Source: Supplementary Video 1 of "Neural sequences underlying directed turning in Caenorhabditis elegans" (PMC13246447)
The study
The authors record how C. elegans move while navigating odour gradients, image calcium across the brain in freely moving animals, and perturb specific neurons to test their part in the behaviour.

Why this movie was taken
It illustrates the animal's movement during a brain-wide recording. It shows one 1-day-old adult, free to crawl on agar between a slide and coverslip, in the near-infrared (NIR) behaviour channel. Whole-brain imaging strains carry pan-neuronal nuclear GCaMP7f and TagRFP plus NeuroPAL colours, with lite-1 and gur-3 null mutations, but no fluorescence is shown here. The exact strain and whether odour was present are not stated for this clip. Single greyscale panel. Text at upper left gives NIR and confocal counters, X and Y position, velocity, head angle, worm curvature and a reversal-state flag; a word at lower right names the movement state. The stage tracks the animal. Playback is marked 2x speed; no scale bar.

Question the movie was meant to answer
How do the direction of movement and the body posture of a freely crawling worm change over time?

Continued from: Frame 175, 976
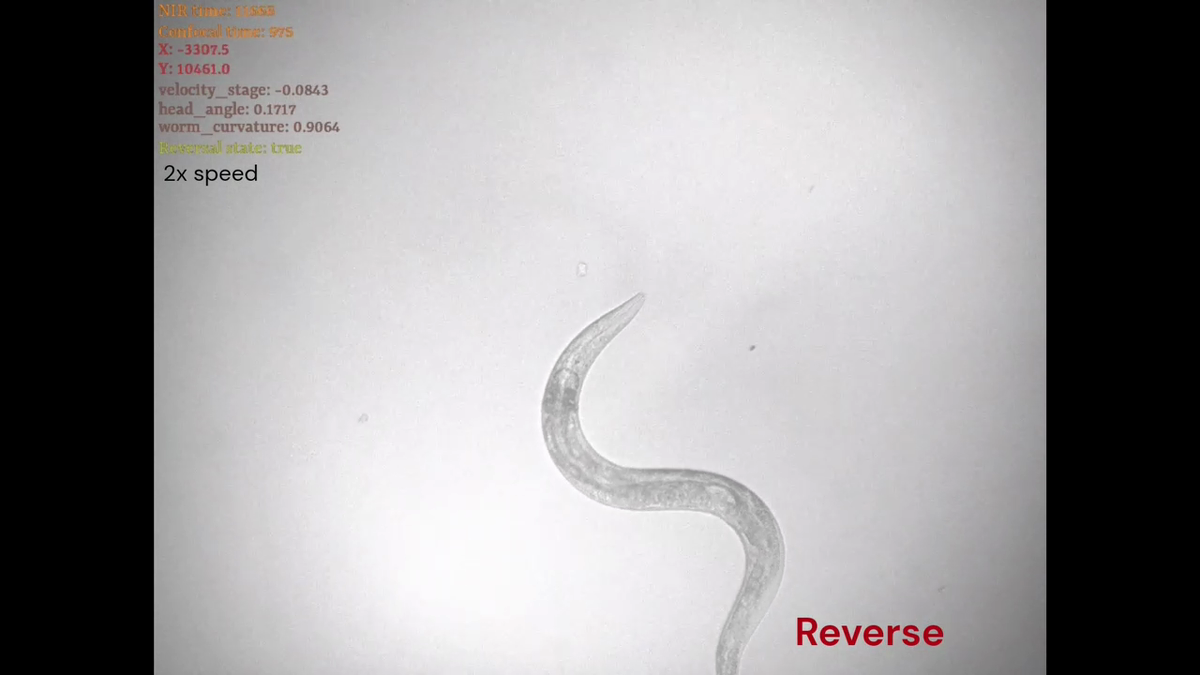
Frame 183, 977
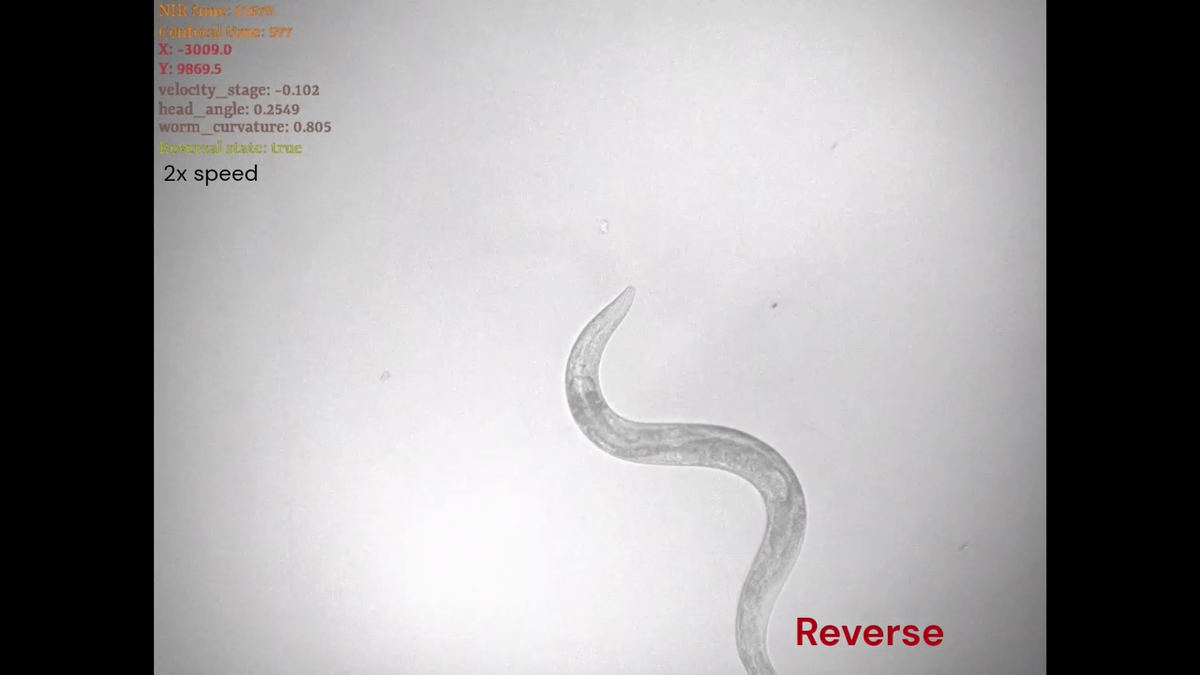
The worm backs up faster (backward speed 0.084 to 0.102), and its reversal is again mostly a clean headward wave. Beside the agar particles, the trunk and hind bends hold their places. The pharynx-intestine junction slides back into the trunk bend and the clear oval structure reaches the far side of the hind bend, both along the body's earlier track. At the rear of the view, the body starts to curve the other way, so the wave is probably still being renewed from behind. Sustained AVA and A-type drive, perhaps slightly stronger, would explain this.

The nose withdraws almost along the neck's former path. The rise in head angle (0.17 to 0.25) is therefore mainly the trunk bend arriving at the neck, with little added steering by head muscles. Curvature falls (0.91 to 0.81) as the front half's broad arc shortens against the nose. That weakens the idea that the arc was building directly into a turn; no turn or forward restart has begun.

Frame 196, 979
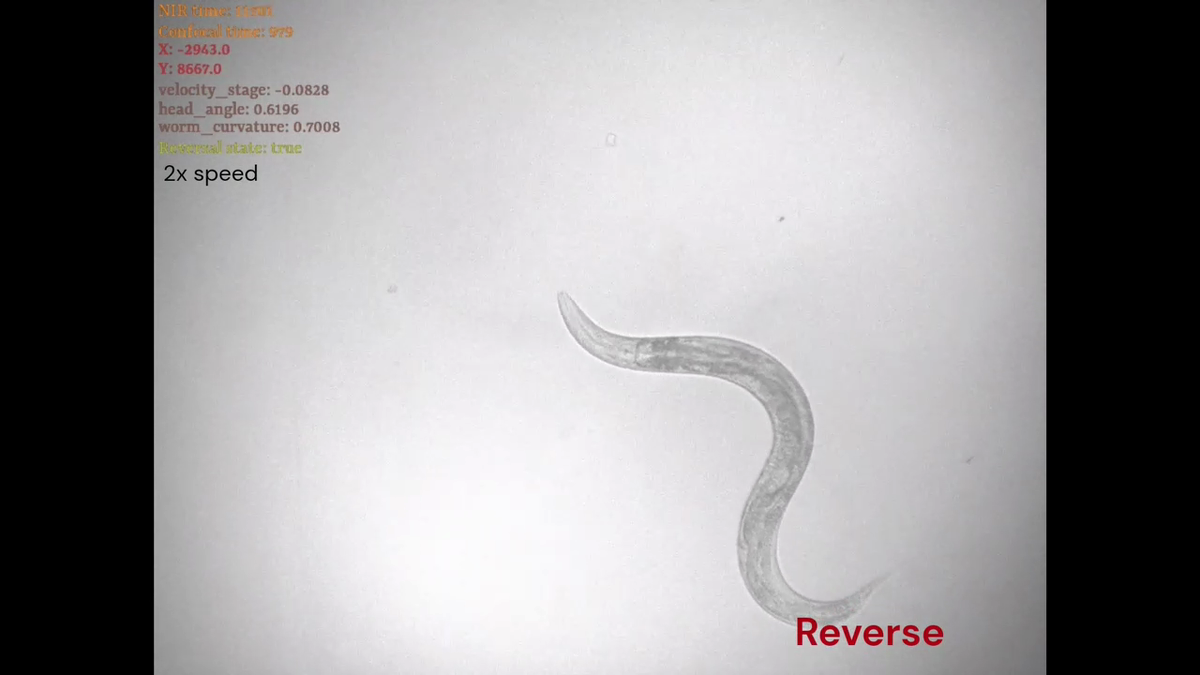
The worm continues its reversal, and its tail comes into view for the first time, curving opposite to the mid-body hind bend. This supports the idea that bends are still being renewed at the rear, probably by posterior A-type motor neurons under AVA input. Beside the agar particles, the hind bend again stays nearly fixed. The pharynx-intestine junction backs out of the trunk bend into the straighter stretch behind it, while the clear oval structure passes beyond the hind bend. Backward speed rises briefly to 0.114, then eases to 0.083.

The head takes up the trunk bend as it arrives, so head angle climbs from 0.25 to 0.62 while curvature falls (0.81 to 0.70). At first the nose retraces the neck's path, but later it swings to the outer side, ending about a body width from that track. Head muscles are thus probably opening the inherited bend, with RMD or other head motor neurons as candidate drivers. A similar outward swing occurred earlier in this reversal without ending it, so this one does not by itself signal a turn.

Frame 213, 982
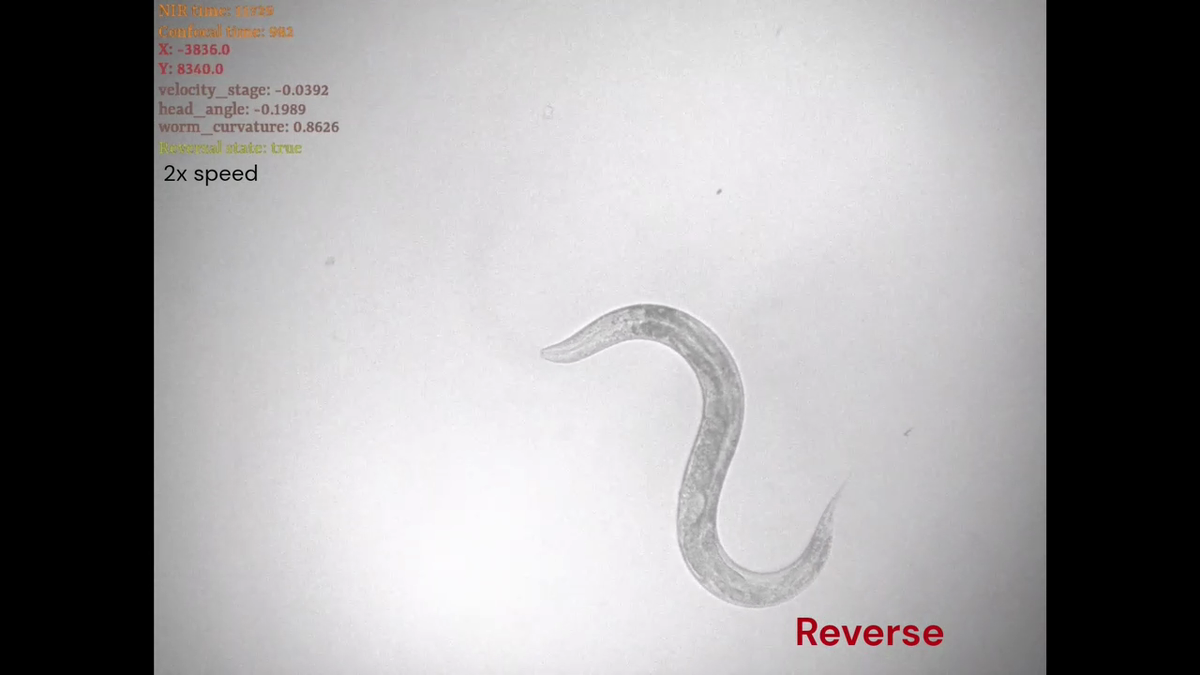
The worm is still reversing, but it slows to less than half its earlier speed (backward speed 0.083 to 0.039) while its head muscles re-aim the head. Beside the agar particles, the hind bend stays nearly fixed as the front of the intestine backs toward it. The clear oval structure slides into the posterior bend, and the tail curls farther round, making a broad U. The headward wave therefore persists, probably with weakening AVA and A-type output.

The nose first sweeps sideways with almost no withdrawal, then backs along a line about a body width to the outer side of the neck's old track. Head angle falls from 0.62 through zero to −0.20, too much for passive retracing. Its driver is uncertain. SMD silencing elsewhere left head bending in reversals intact but made reversals last longer (PMC7014571), so SMD may be helping to end this one rather than bending the head.

This movement carries the head toward the inside of the approaching hind bend, broadening the front arc as curvature rises (0.70 to 0.86). The same pairing of slowing and head swing occurred half a wave earlier, on the other side, without ending the reversal. It may be a recurring head oscillation or preparation for a turn; neither a turn nor a forward restart has begun.

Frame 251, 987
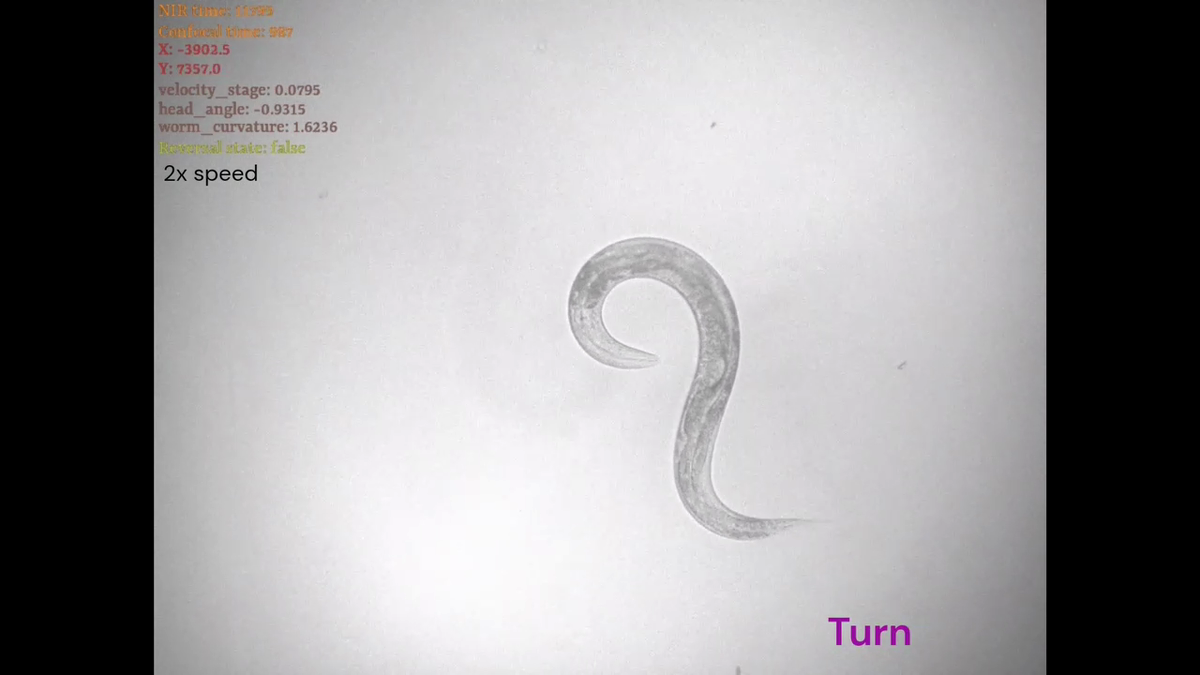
The worm ends its reversal by curling its head and then starts forward into a turn, settling the earlier uncertainty: this head swing led directly into reorientation. The nose sweeps inward while the body almost stops (velocity −0.039 to −0.007), so the steering bend begins before forward motion returns. Head angle reaches −1.24, beyond any earlier swing, and the same-side bend behind it merges with the head into a hook.

Beside the agar particles, the front arc and posterior bend stay nearly fixed as velocity rises to 0.080. The pharynx-intestine junction rounds the arc, the clear oval structure advances and the tail is drawn along its track. The wave therefore runs tailward again, probably through B-type motor neurons with AVB drive. Head angle then eases to −0.93 as the nose straightens, yet curvature climbs to 1.62 as the bend takes in more body.

SMD and RIV, implicated in post-reversal turns elsewhere, are candidate drivers. The nose now faces the trunk, but most of the body has yet to follow.

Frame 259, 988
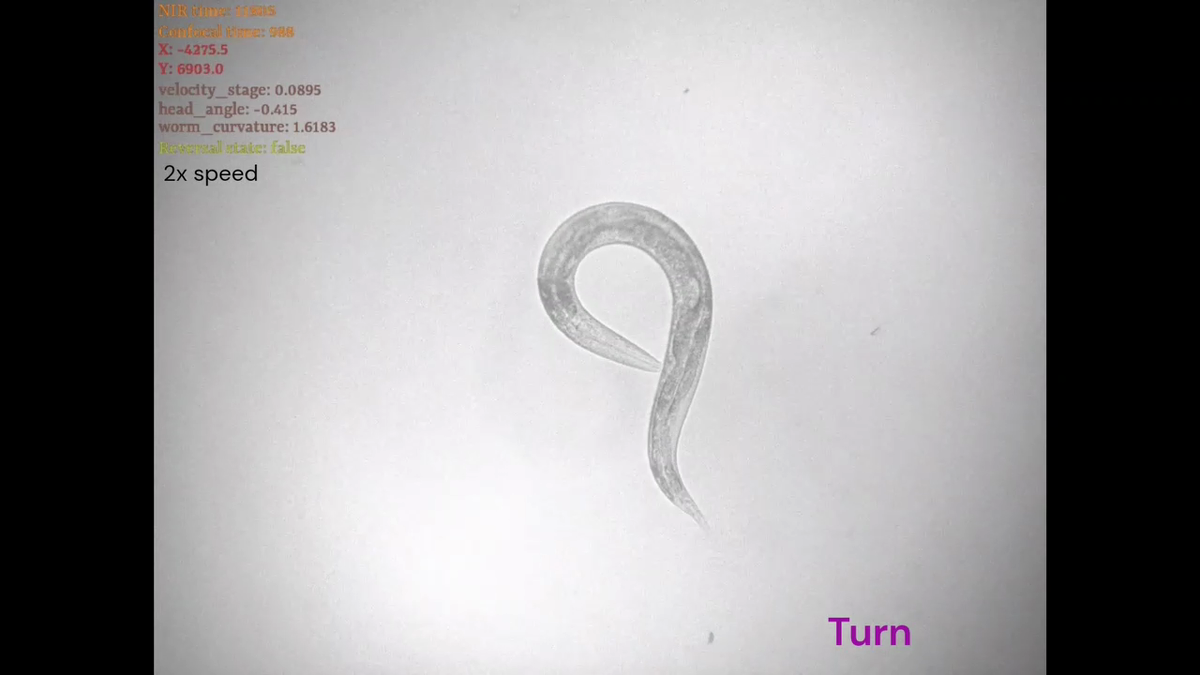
The worm is pushing forward through its turn, and its nose now meets its own trunk, nearly closing the hook into an omega-like loop. Beside the agar particles, the front arc stays nearly fixed while the pharynx-intestine junction rounds it and the clear oval structure moves into its rear side. The deep bend is thus passing tailward with little slip at slightly higher velocity (0.080 to 0.090), as B-type motor neurons with AVB drive would produce.

The head straightens (head angle −0.93 to −0.42), but curvature barely changes (1.62), because the bend has moved back rather than disappeared. This straightening starts before the nose reaches the trunk, so contact did not initiate it. Head muscles are probably releasing the bent side, perhaps as SMD or RIV output falls. The tail swings outside its old track as the posterior bend opens.

Whether the nose slides along the trunk, crosses it or backs off remains open; touch neurons could respond, but no reaction is visible yet.

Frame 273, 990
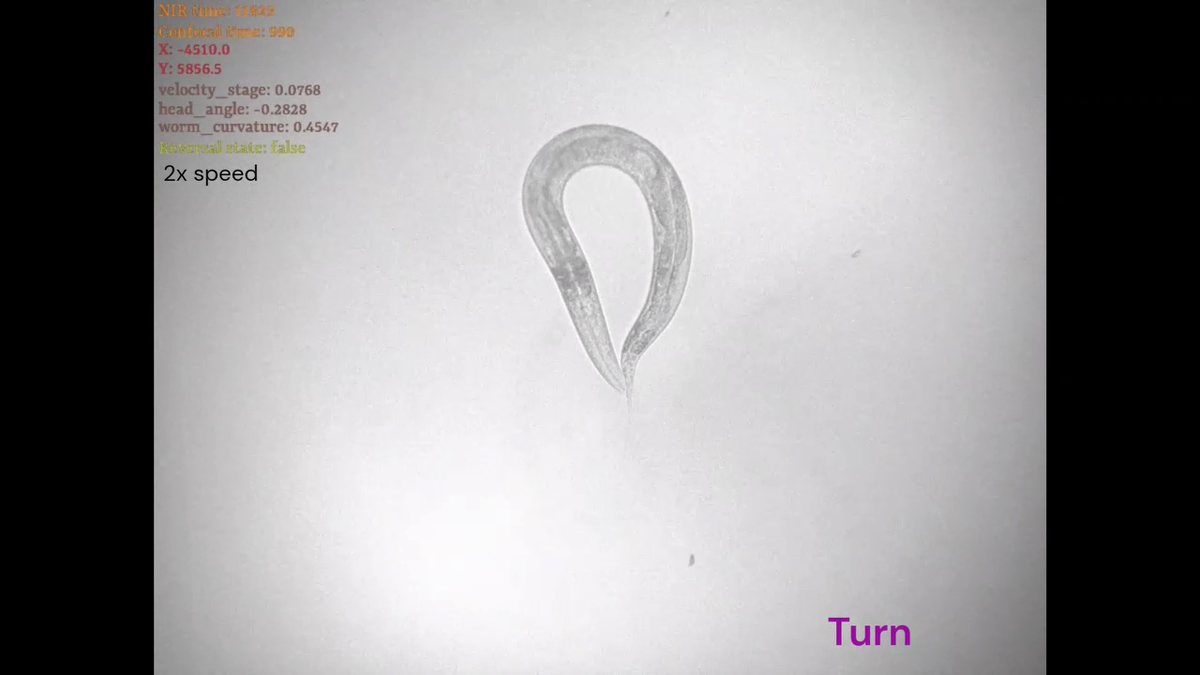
The worm keeps driving forward through its turn, and its nose neither crosses the trunk nor backs off. Instead, the nose slides along the trunk's inner side toward the tail, while the trunk is drawn past it the other way. Beside the agar particles, the front arc and posterior bend stay nearly fixed. The pharynx-intestine junction moves into the straighter limb, the clear oval structure climbs into the arc, and the tail is pulled through the posterior bend. The deep bend thus keeps passing tailward, consistent with B-type and AVB drive.

The head opens from pointing across the trunk to running roughly opposite the rear body's forward heading. Head muscles probably keep releasing, though the trunk may also guide the nose. Nose touch can trigger reversals in *C. elegans*, yet here velocity stays positive (0.090 to 0.077).

The curvature drop (1.62 to 0.45) is probably a midline-tracking error from self-contact, since the body remains deeply looped; the accompanying head angle (−0.28) is uncertain too. The turn is not finished.

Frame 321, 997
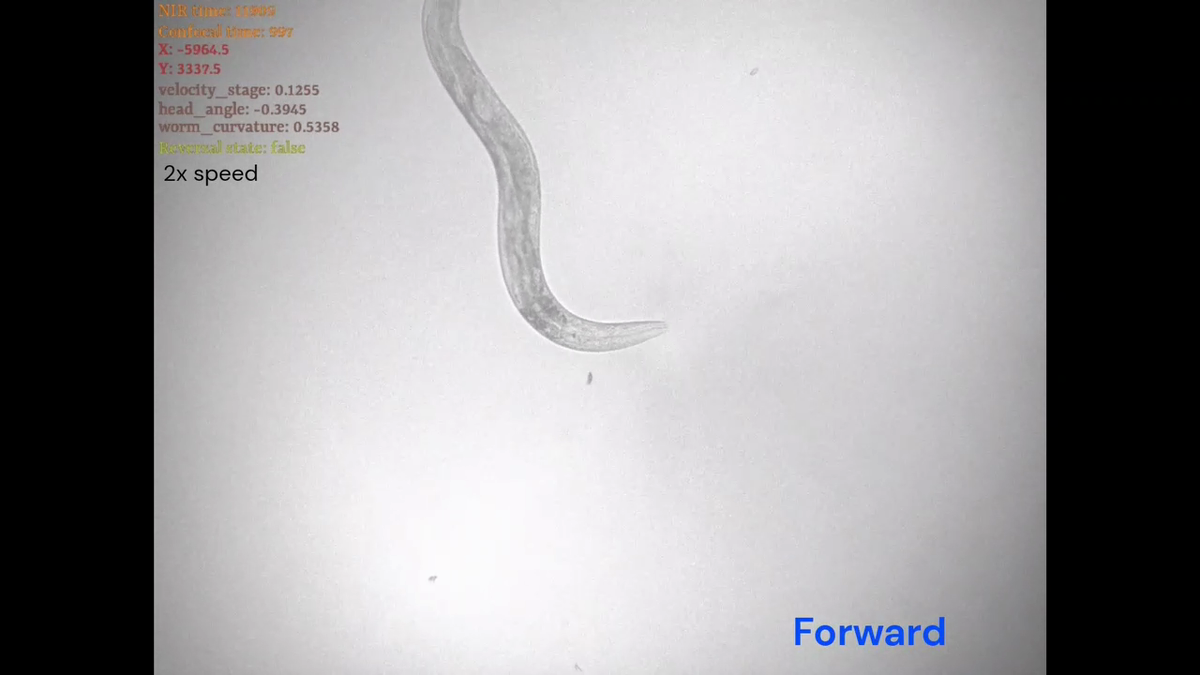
The worm completes its turn and resumes a forward run. The tail is drawn back past the nose, so the head slips past the tail tip instead of crossing the trunk. The clear oval structure rounds the arc and enters the straight limb, leading the hind body and tail around it. Sustained B-type and AVB drive probably carries this deep bend out through the tail, leaving the front body roughly opposite its heading at the start of the turn.

Meanwhile the head restarts its oscillation: it swings toward the turn side, weakly to the opposite side, then strongly back. This last swing turns the head through about a right angle; SMD or RMD are candidate drivers. Velocity dips to 0.062, then reaches 0.126, the fastest forward reading so far.

The curvature readout rebounds to 1.00 and dips again to 0.39 while the tail still lies against the neck, although the front body is unbending smoothly; both dips fit tracking errors during contact. Once the tail is clear, the lower values (0.71 to 0.28) are real. The readout follows roughly the front two-thirds of the body, which has straightened while the loop persists farther back. It then rises to 0.54 with the new head swing.

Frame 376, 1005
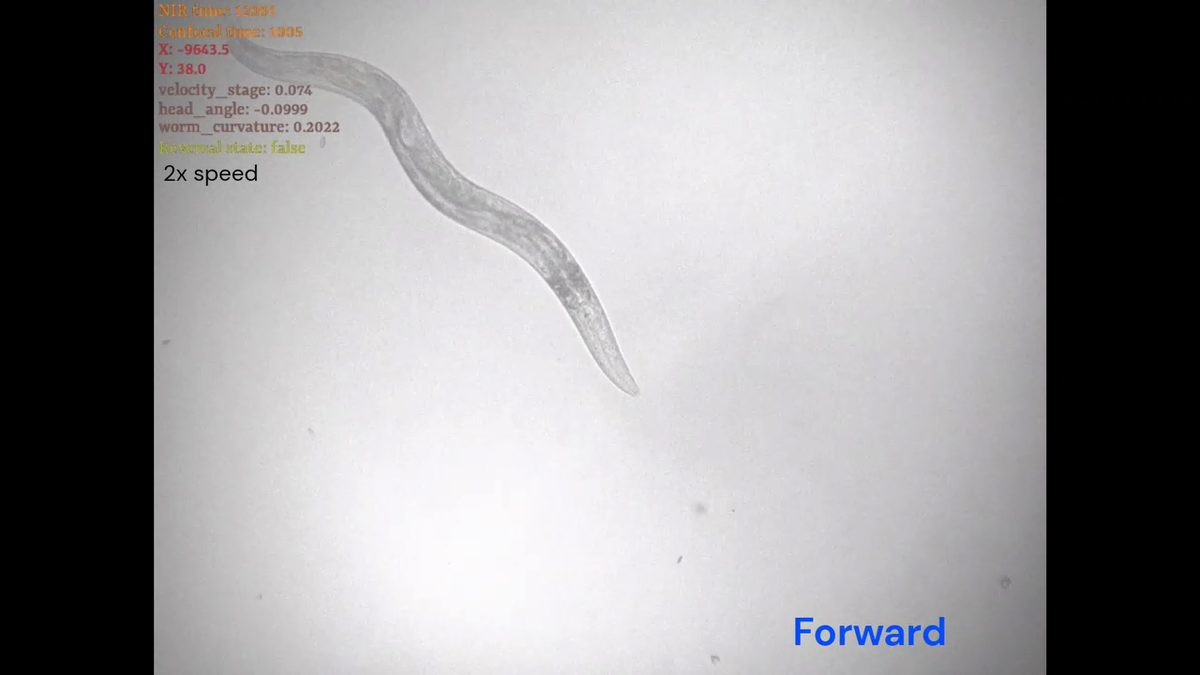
The worm settles into a straighter forward run, and its head muscles return to balanced swings of shrinking size. Head angle goes from −0.39 to +0.36, back to −0.29, to +0.22 and then −0.10. The first counter-swing gives back about four-fifths of the head's last turn (some 80 of 105 degrees), so little of that bias is kept and the course shifts only modestly toward the turn side. SMD and RMD are plausible drivers of this alternation.

Beside the agar particle, the old neck bend stays nearly fixed as the front intestine, the clear oval structure and finally the hind body slide through it. The wave still runs tailward with little slip, as expected from B-type and AVB drive. The bends that follow are shallower, and curvature falls from 0.54 to 0.20 as the deep bend leaves the front body.

Velocity peaks at 0.137, then declines to 0.074, perhaps because motor drive is weakening. Slowing preceded the earlier reversal, but there is no deep head bend or backward slip here, so it does not yet signal another.

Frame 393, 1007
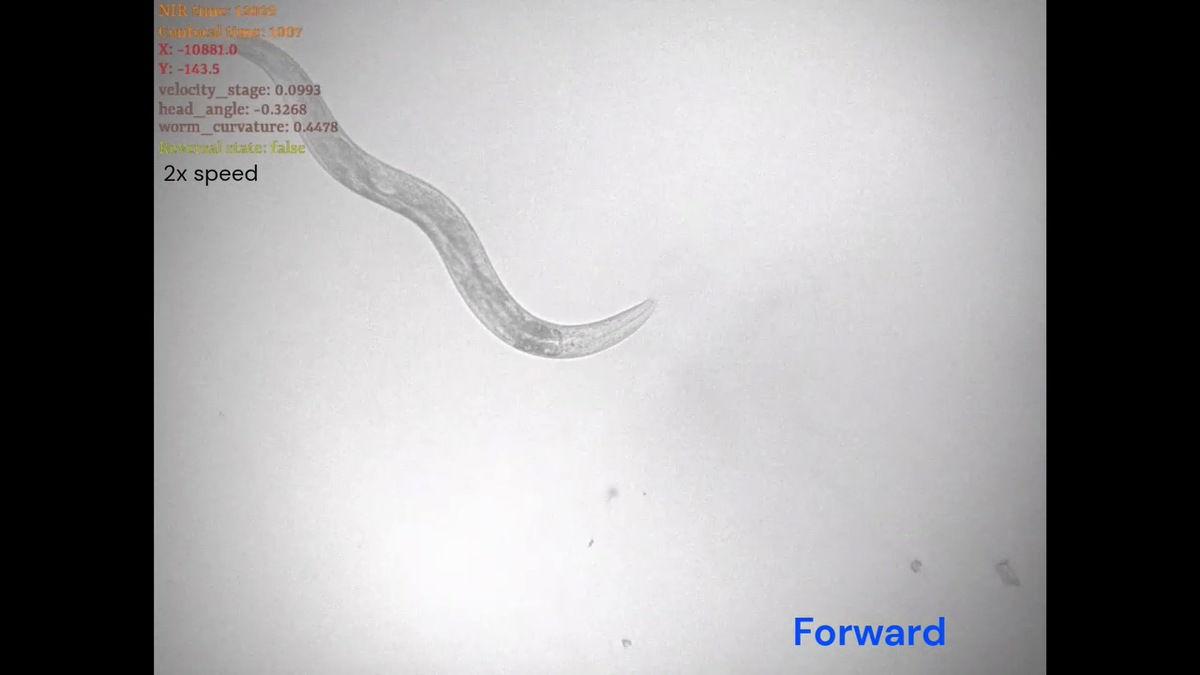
The worm speeds up again (velocity 0.074 to 0.099) and makes a deeper head bend, steering to the same side as its earlier sharp turn. The recent slowing therefore did not lead to a reversal. The nose swings fastest at first, then more gradually, turning its heading by nearly a right angle.

Beside the agar particle, the trunk bends stay nearly fixed while the clear oval structure slides forward through one of them. The new bend sits close to where the nose was when the swing began, and the pharynx-intestine junction has now advanced into it. It is thus already passing tailward, consistent with B-type and AVB drive. That shift raises curvature (0.20 to 0.45), while head angle peaks at −0.44 and eases to −0.33, although the stepwise readout misses the last part of the swing.

The head swings are less balanced than they just were. SMD probably helps sustain this one, but whether it changes course depends on the next counter-swing.

